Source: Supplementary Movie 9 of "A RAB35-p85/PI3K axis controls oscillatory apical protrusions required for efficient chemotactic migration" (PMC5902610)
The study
The authors silence or overexpress RAB35 in cultured cells, mainly mouse embryonic fibroblasts (MEFs), and test what it does in actin-rich protrusions, including circular dorsal ruffles on the upper cell surface, and in several kinds of cell migration.

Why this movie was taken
It is the scratch wound assay, in which cells move into a cell-free gap with no growth factor gradient described. A confluent layer of MEFs was scratched with a pipette tip and filmed by time-lapse. Two panels are stacked: top, cells given a scrambled control siRNA ("Scrambled"); bottom, cells given siRNA against Rab35 ("siRab35"). The images are greyscale transmitted light, apparently phase contrast, with no fluorescent marker. The printed clock runs from 0 to 1435 min over 288 frames, about 5 min apart. Scale bar 100 µm, as given for the matching figure.

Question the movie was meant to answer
How do control and Rab35-silenced cells at the wound edges behave after scratching, in the protrusions they extend and in how they cover the gap, and do the two differ?

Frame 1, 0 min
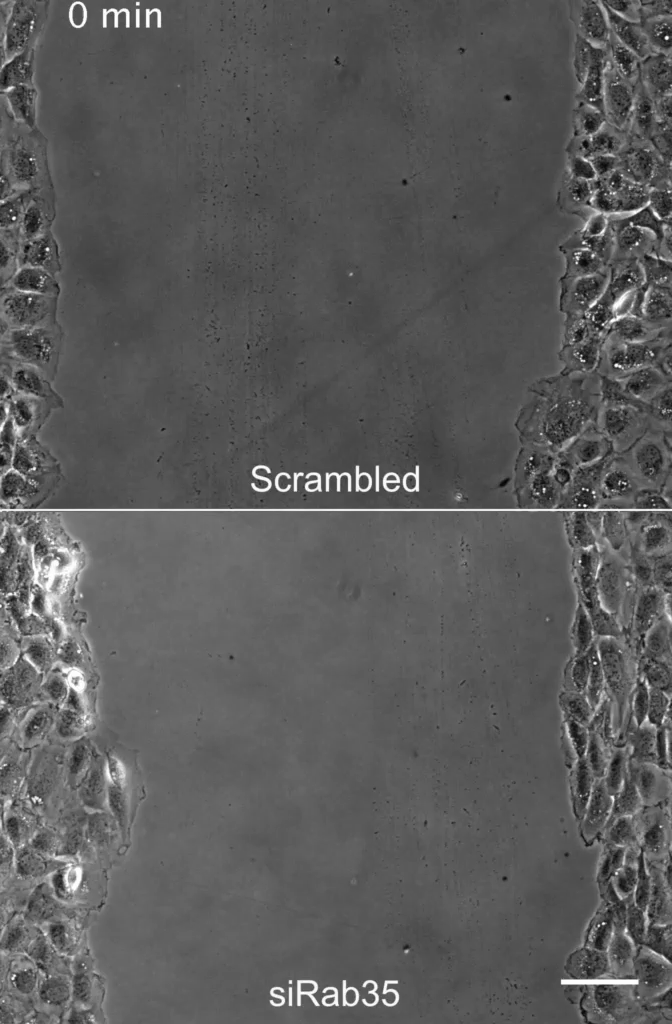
These mouse fibroblasts form a crowded sheet that has just lost its neighbours on one side, and the edge cells are starting to treat the bare surface as space to move into. Fibroblasts normally crawl by Rac- and Arp2/3-driven actin polymerisation, which pushes out a flat lamellipodium. Adhesions anchor it, and myosin pulls the cell body and nucleus after it. Contact with neighbours restrains protrusion, so a free edge biases cells outward without any growth factor gradient. In other work, RAB35 acts at the plasma membrane and endosomes, where it affects recycling and actin regulators such as Rac1, Cdc42 and fascin (studies listed in PMC10121692). Silencing it could therefore alter protrusion, steering or cell-cell cohesion, and this assay asks whether gap crossing needs it.

At clock 0 both gaps are empty, about 580-680 µm wide in the control and 540-620 µm in the silenced culture, so advance is fairer to compare than remaining gap. Edge cells in both already bear thin, nucleus-free lamellae with dark, irregular rims, so spreading has probably begun since the scratch. Along one silenced edge a group bulges outward behind a broad lamella, and a few rounded, phase-bright cells may be dividing or damaged. No clear Rab35-dependent difference is established yet.

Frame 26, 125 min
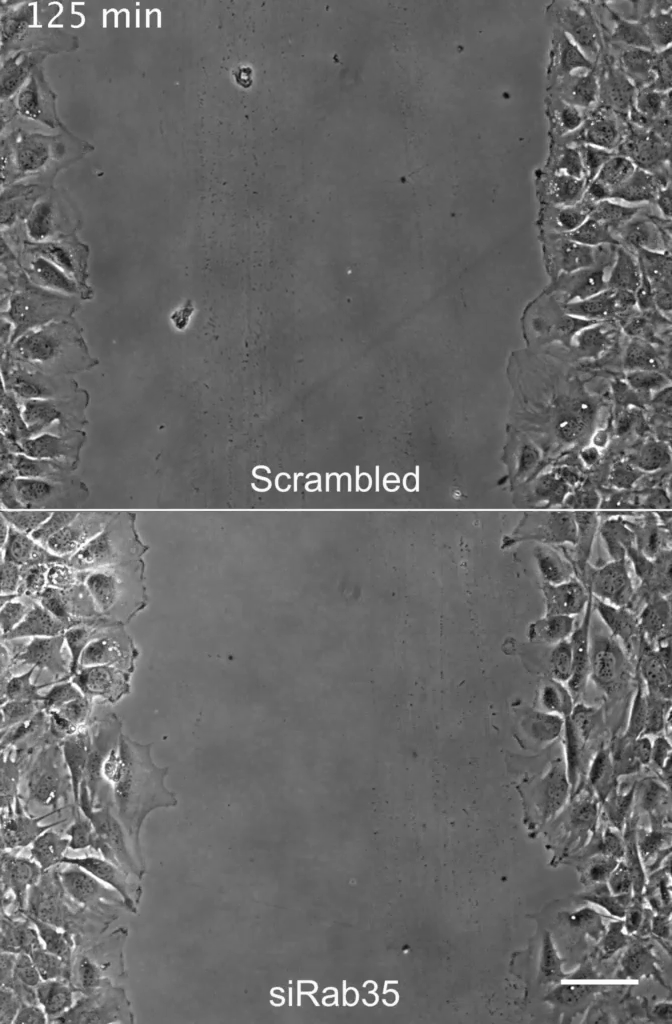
Edge cells in both cultures have moved from first spreading to active crawling, and so far they advance mainly by lamella extension, with many cell bodies lagging behind. Control edges have gained roughly 10 to 55 µm and silenced edges about 10 to 80 µm, narrowing the gaps by about 70 and 100 µm on average. Rab35 silencing therefore has not blocked the early response, and its modest lead is smaller than the spread along a single edge.

The broad lamella of the bulging silenced group ends as pointed tips joined by concave arcs, probably adhesions pinning the rim while actomyosin pulls the membrane between them inward. Behind both fronts, cells have become more angular, with sharper phase-bright borders, which suggests that crowding is easing or contractility rising.

The bright, rounded silenced cells had largely flattened by about 40 min without visibly splitting, so scratch-disturbed cells re-spreading probably fits them better than death, though division is not excluded. The stretch of edge beside them gained most on that side, so part of the silenced lead may be this recovery. Two loose bodies settled in the control gap and have not spread.

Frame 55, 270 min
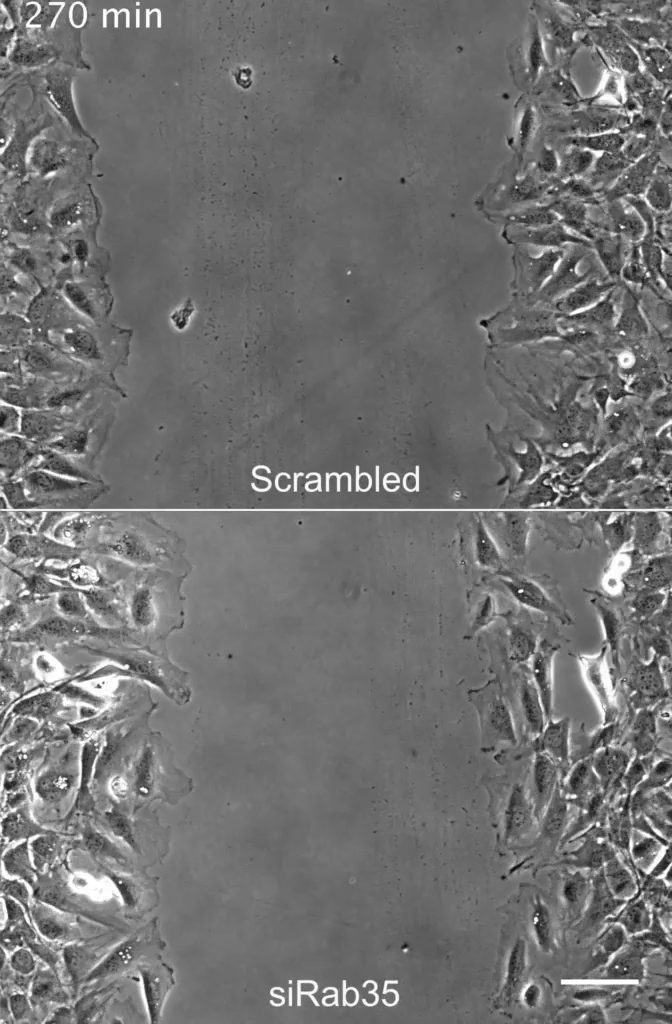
Edge cells have settled into full crawling, with cell bodies now following their lamellae. In the bulging silenced group, the nucleus and the lamella tip both advanced about 25 to 30 µm, so the protrusion is now matched by forward transport of the cell. Control edges gained roughly 15 to 75 µm and silenced edges about 15 to 90 µm; the ranges overlap, so Rab35 loss still produces no clear difference in net advance.

Division has begun behind the silenced front, and it opens the sheet. From about 220 min a well-spread cell draws in its margin, leaving a round bare patch between itself and the front cells. It is a bright sphere by 250 and two-lobed by 270, as in mitosis, when cells dismantle adhesions and stiffen their actomyosin cortex. A second spread cell contracts between 260 and 270 and opens another patch; its division is not yet visible. These openings therefore fit cells letting go to divide better than traction or weaker cohesion. A control cell that contracts by 270 bares a similar, smaller patch, so such openings are no marker of RAB35 loss. Dividing cells could also add to the advancing sheet.

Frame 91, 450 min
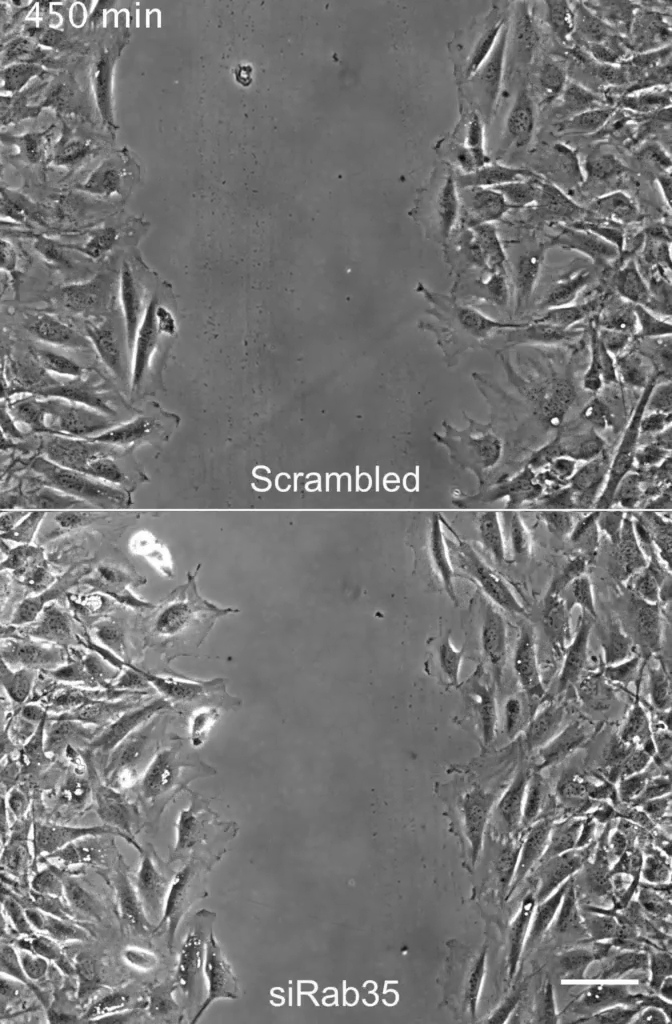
The edge cells are still crawling steadily, but some now act as individuals rather than as parts of a continuous rim. Control edges gained roughly 20 to 100 µm, and silenced edges ranged from no gain to about 90 µm. The gaps narrowed by about 135 and 110 µm, so the silenced culture's early lead has not held, and no consistent difference has appeared.

One silenced edge cell has pulled partly away from its neighbours, its broad lamella drawn into several pointed arms, probably adhesions resisting contraction without one dominant front. Control cells send out forked or ragged leading lamellae too, so polarity loss cannot be pinned on RAB35.

Division continues in the silenced sheet. Daughters of the cell that was two-lobed at 270 min spread from 300, and the second contracted cell is round at 300 and has split by 330. Their daughters and neighbours cover the openings by about 390-450 min, so cohesion was not lost. A cell beside the many-armed one contracts at 400, rounds by 420 and is two-lobed by 450. Another bright, poorly spread cell at this edge has not divided.

One control lamella reached a loose body by about 410-420 min and dragged it about 20 µm back toward the cell, consistent with adhesion coupled to rearward actin flow.

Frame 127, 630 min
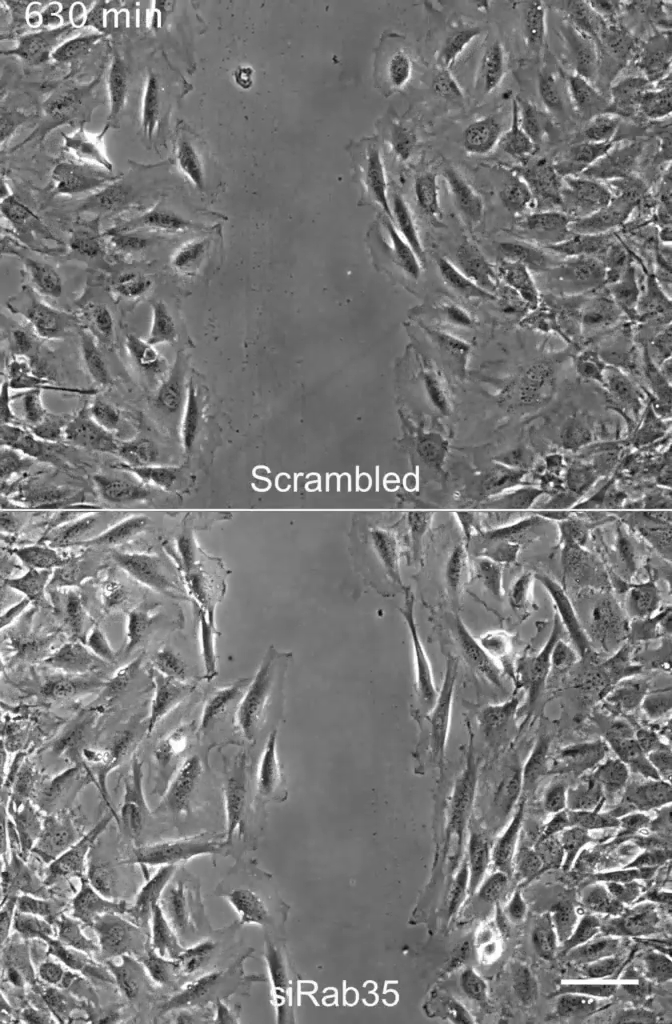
Division has joined crawling at the wound edge in both cultures, and new daughters are being recruited into the front. In the silenced culture, the many-armed edge cell is still spread at 500 min, round by 510, two-lobed by 540 and respread as elongated cells by 570-590. Its arms had been out since about 390 min, too long before this quick rounding to be mitotic retraction alone. A control edge spindle contracts at 510, splits by about 550-560, and its daughters spread by 570-600 around the loose body the front had picked up. The bright, poorly spread silenced cell nearby flattened into a spindle by 480, and the cell beside it turned parallel to it by 500, so the pair now leading that edge are neighbours rather than daughters.

Control edges gained roughly 20 to 105 µm. Silenced edges ranged from no net gain, where the arms withdrew, to about 100 µm. Rab35 loss still shows no clear block, though this gap narrowed less, by about 105 µm against 145.

Many front cells now lie along the wound in both cultures, most strikingly as drawn-out spindles on one slow silenced edge (about 20 to 30 µm). Tension along the rim may align them, but one edge cannot assign this to RAB35.

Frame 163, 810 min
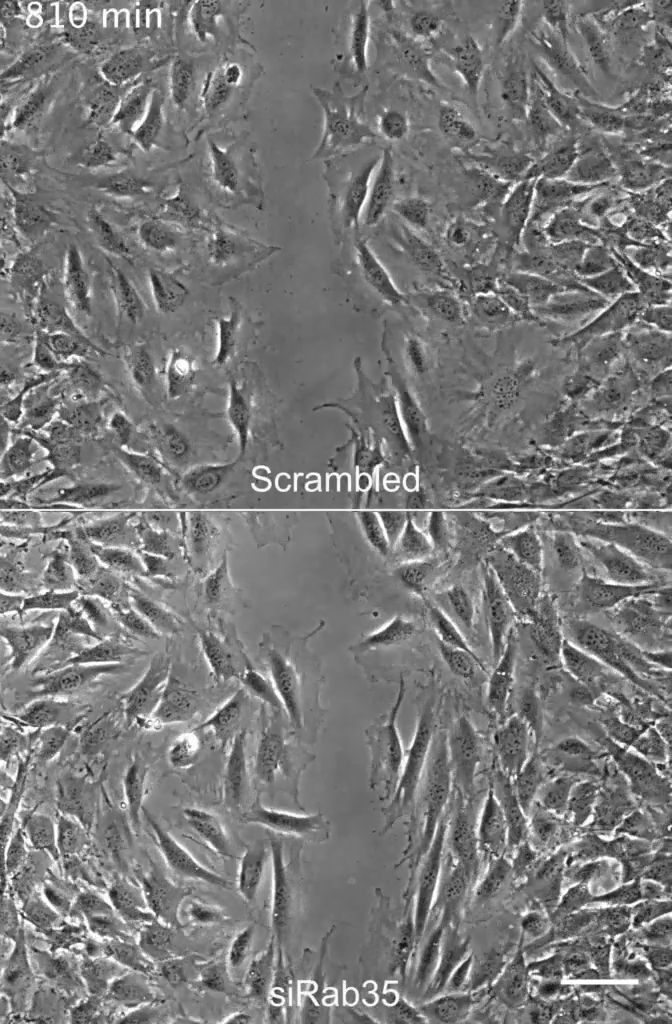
The edge cells are changing direction as they crawl, so the front advances partly by cells turning into the gap. In the silenced culture, what appears to be one leading spindle lies along the wound until 720 min, shortens to a compact body by 740, re-extends nearly perpendicular by 750 and points across the gap by 810. An upper cell on the opposite edge swings round more gradually. Probably the first cell drops its old axis and a new lamella sets the next, as when Rac activity shifts. RAB35-depleted cells can therefore still repolarise. The bundle of spindles beside the upper cell stays parallel to the wound yet moves forward, apparently by side lamellae.

Control edges gained roughly 35 to 100 µm and silenced edges 15 to 100 µm; they overlap, and no opposing lamellae have clearly met. The remaining gaps average about 90 and 80 µm.

In the control, an advancing cell reaches the second loose body and shifts it about 10 µm backward by 810 min, supporting the rearward-flow reading. Division also continues behind both fronts. A control cell contracts at 630, is two-lobed by 655 and its daughters respread by 690; a silenced cell round at 650 splits by 665 and flattens by 700. Each contraction briefly bares substrate. A bright body carried along with each sheet never splits or spreads, so it is more likely loosely attached or dead.

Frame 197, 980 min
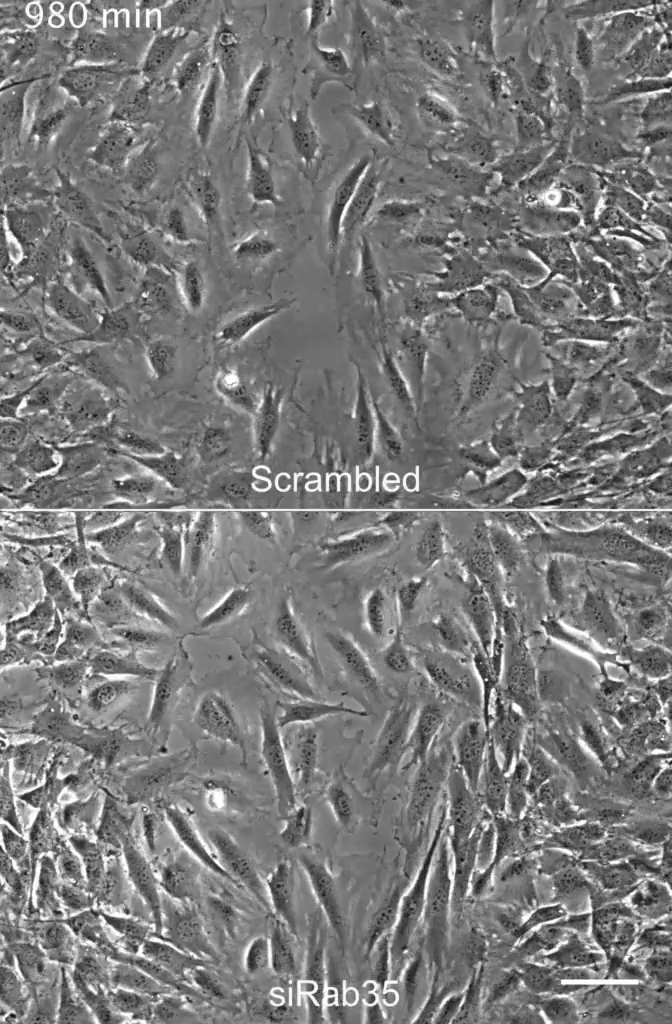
The two fronts are now meeting, and the cells are switching from invading bare surface to joining opposing neighbours. In the silenced culture, lamellae first meet around 860 min and bridge nearly the whole gap by 935. The upper spindle that had swung round crosses about 40 µm from the opposite edge, and by 950-980 lies obliquely among cells from the other side. The spindle that pointed across the gap at 810 instead shortens by 850 and becomes a compact, many-pointed cell on its own side by 900, so turning into the gap did not commit it to crossing. Control fronts join in the upper gap by about 960, while a lower pocket, up to about 85 µm wide, stays open. Contact inhibition of locomotion probably quiets lamellae where they meet, since bodies mostly settle side by side. The silenced gap closed first but began about 60 µm narrower, so RAB35 loss has not prevented closure, and faster closure is unproven.

A control spindle also turns into its gap by 950 min. Behind one silenced front, an opening with a concave, taut-looking margin appears by 840 min and largely fills by 980, while another opens nearby. No cell is seen rounding at that margin, so stretching under traction fits best.

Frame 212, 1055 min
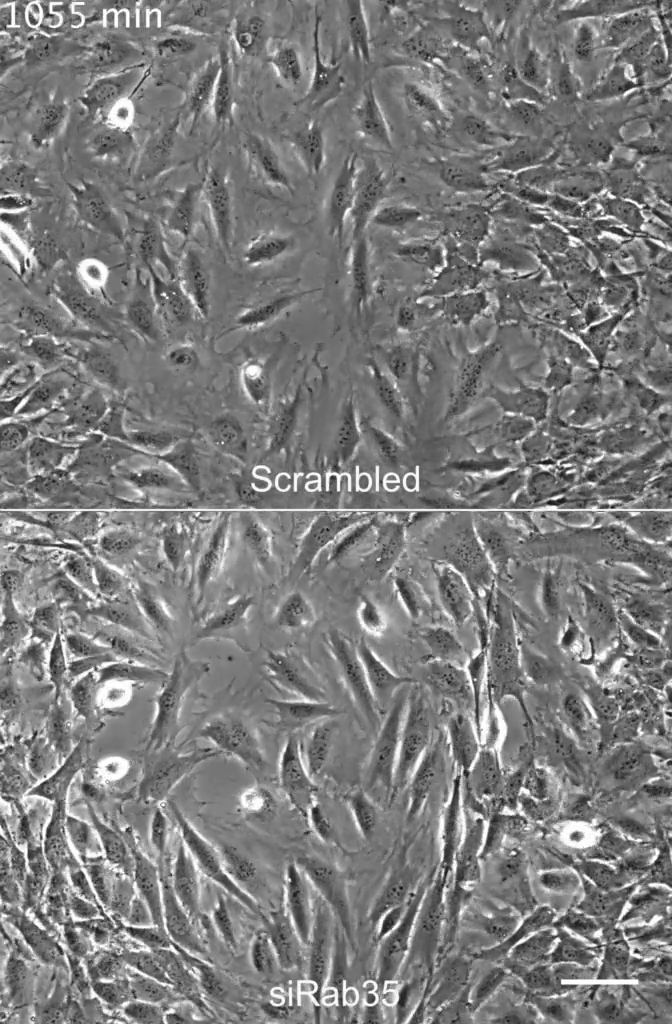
With the fronts largely joined, cells within the sheets are now rounding up, probably to divide, in both cultures. The clearest case lies behind a silenced front: a bright, retracting cell rounds by 990 min, is two-lobed by 1005, forms two touching bodies by 1020 and has largely flattened by 1055. Its withdrawal from 980 bares substrate around it, which fills as the daughters spread. Rab35-silenced cells can therefore still release adhesions, round, furrow and respread within about 75 min.

Two silenced neighbours on the other side are still spread at 1030, contract by 1040 and are round by 1050-1055, exposing bare substrate between them. Two control cells follow the same course, contracting by 1040 and round by 1050-1055, one of them still moored by a thin tether; these later cells' fates are not yet visible. Rounding therefore takes a similar 10 to 20 min in both cultures here.

The control pocket has narrowed and is now nearly covered, so both gaps are bridged. Small bare patches persist between silenced cells, one with a widening, concave margin. Because rounding cells bare substrate in both cultures, such openings do not establish weaker cohesion.

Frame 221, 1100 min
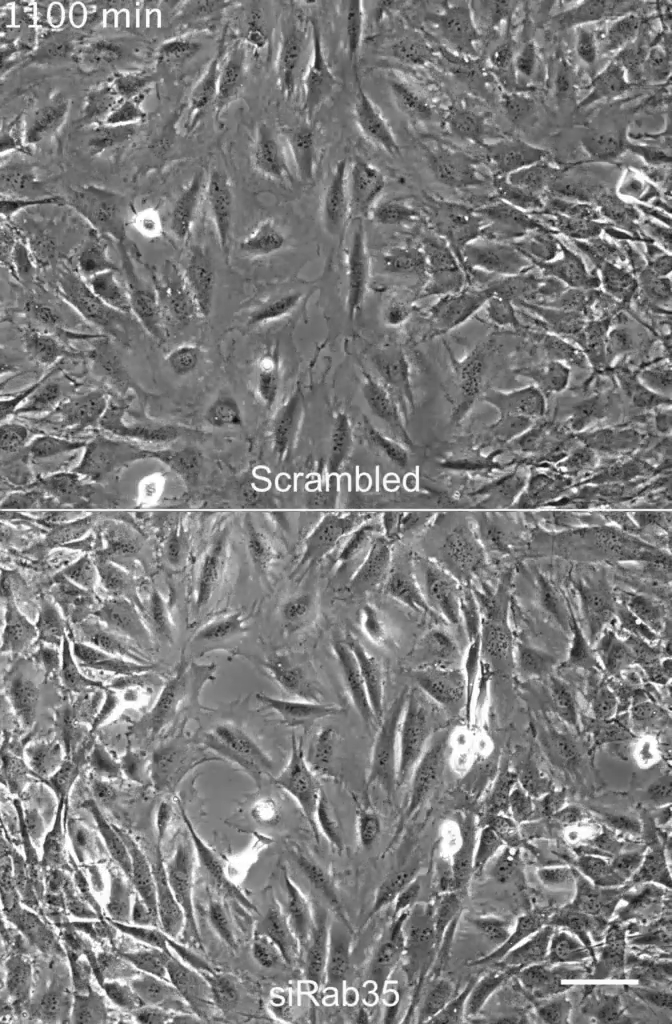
Division now reshapes the joined sheets, and the cells that had just rounded are completing it in both cultures. The two silenced neighbours become two-lobed by 1070 min and their daughters spread by 1080-1100, refilling the substrate between them. A round control cell is two-lobed by 1080 and flattening by 1085-1090. Among the silenced spindles, two neighbours shorten and round by 1070, forming a cluster of about four bodies by 1100, probably two daughter pairs. Cortical tension and a contractile actomyosin ring would drive this sequence. In other cells, RAB35 supports late cytokinesis by acting on the intercellular bridge; furrowing clearly proceeds here, but final abscission cannot be judged.

More silenced than control cells are rounded now, but one field cannot establish faster proliferation. New control cells round by 1090-1100.

Beside the persistent silenced opening, a spread cell contracts from about 1070 and stays tethered by thin arms, enlarging the bare area; its fate is unresolved.

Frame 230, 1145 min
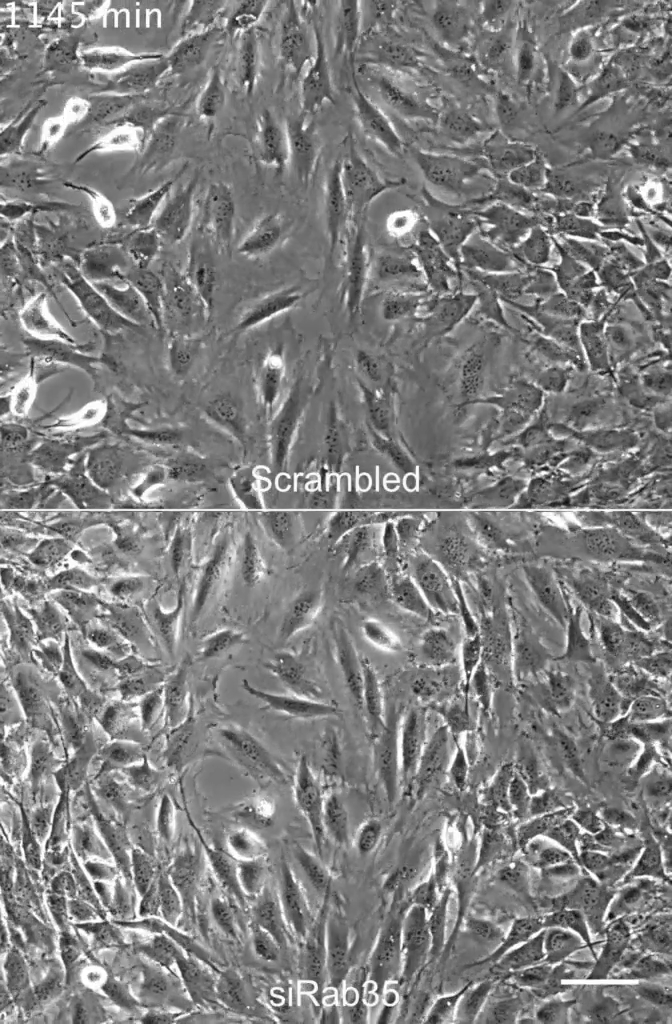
Cell rounding and division have now shifted mainly to the control sheet, while the silenced cells are finishing theirs. Behind one control front, a cell that was round at 1100 min splits by 1110, and its apparent daughters are spread arms-out by 1115-1120. A nearby cell rounds by 1115, keeps a thin trailing tether and becomes two-lobed by 1140. Such tethers are probably retraction fibres, which hold a rounding cell in place and can guide respreading.

Several control neighbours contract from about 1130, and two withdraw from each other, exposing bare substrate between them. Their division is not yet visible. More silenced than control cells were rounded at 1100 min and the balance has since reversed, so rounding appears to come in local bursts, and neither it nor the resulting openings marks RAB35 loss.

In the silenced culture, the four-body cluster has flattened into elongated cells by about 1130. The tethered cell beside the persistent opening has also largely respread, possibly as two cells, and the opening shrinks slightly. The joined fronts otherwise hold.

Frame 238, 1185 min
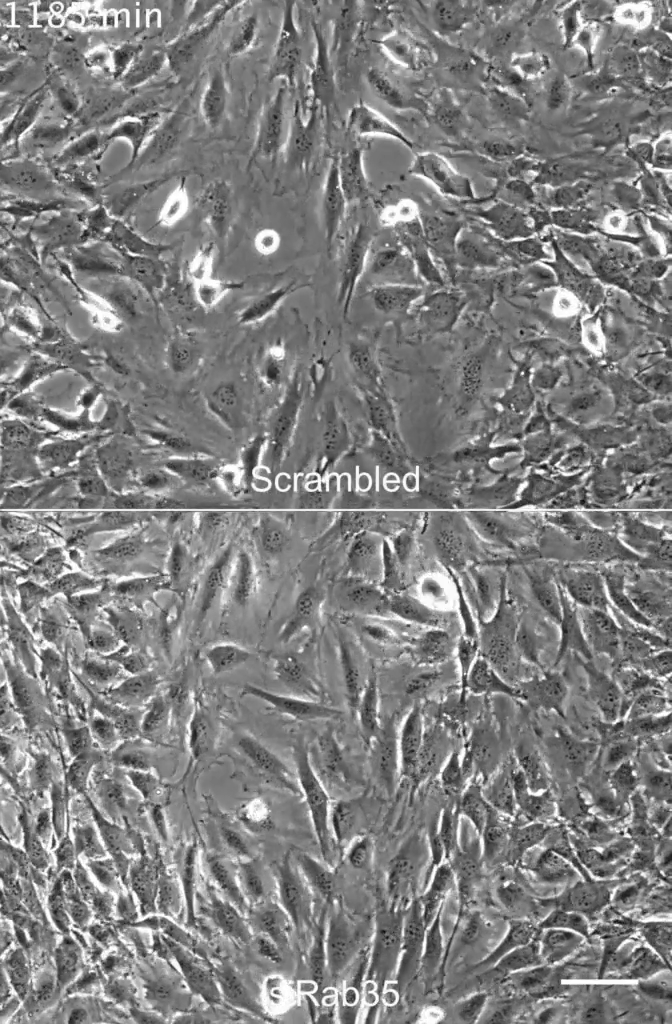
Mitosis is now frequent among control cells inside the former gap, so cells that crawled in are multiplying there. One star-shaped cell retracts by 1160 min, shows a bar across its centre at 1165-1175, probably the metaphase plate, and is two-lobed by 1180-1185 while still holding thin arms. It therefore seems to divide without ever becoming fully round. Its neighbour is still spread at 1160, contracts by 1165 and is a smooth sphere by 1180, a speed that fits adhesion loss plus rising cortical tension at mitotic entry.

Earlier-rounded control cells are finishing: the tethered pair has flattened by 1160, and one of the two withdrawn neighbours apparently splits at 1170-1180. Another opening appears by 1180 between contracting control cells, further evidence that openings do not mark RAB35 loss.

In the silenced sheet, a round cell splits by 1150 and its daughters spread by 1165, while another cell rounds by 1185. Lamellae keep covering its persistent opening, so closure continues there with fewer divisions for now, consistent with local bursts.

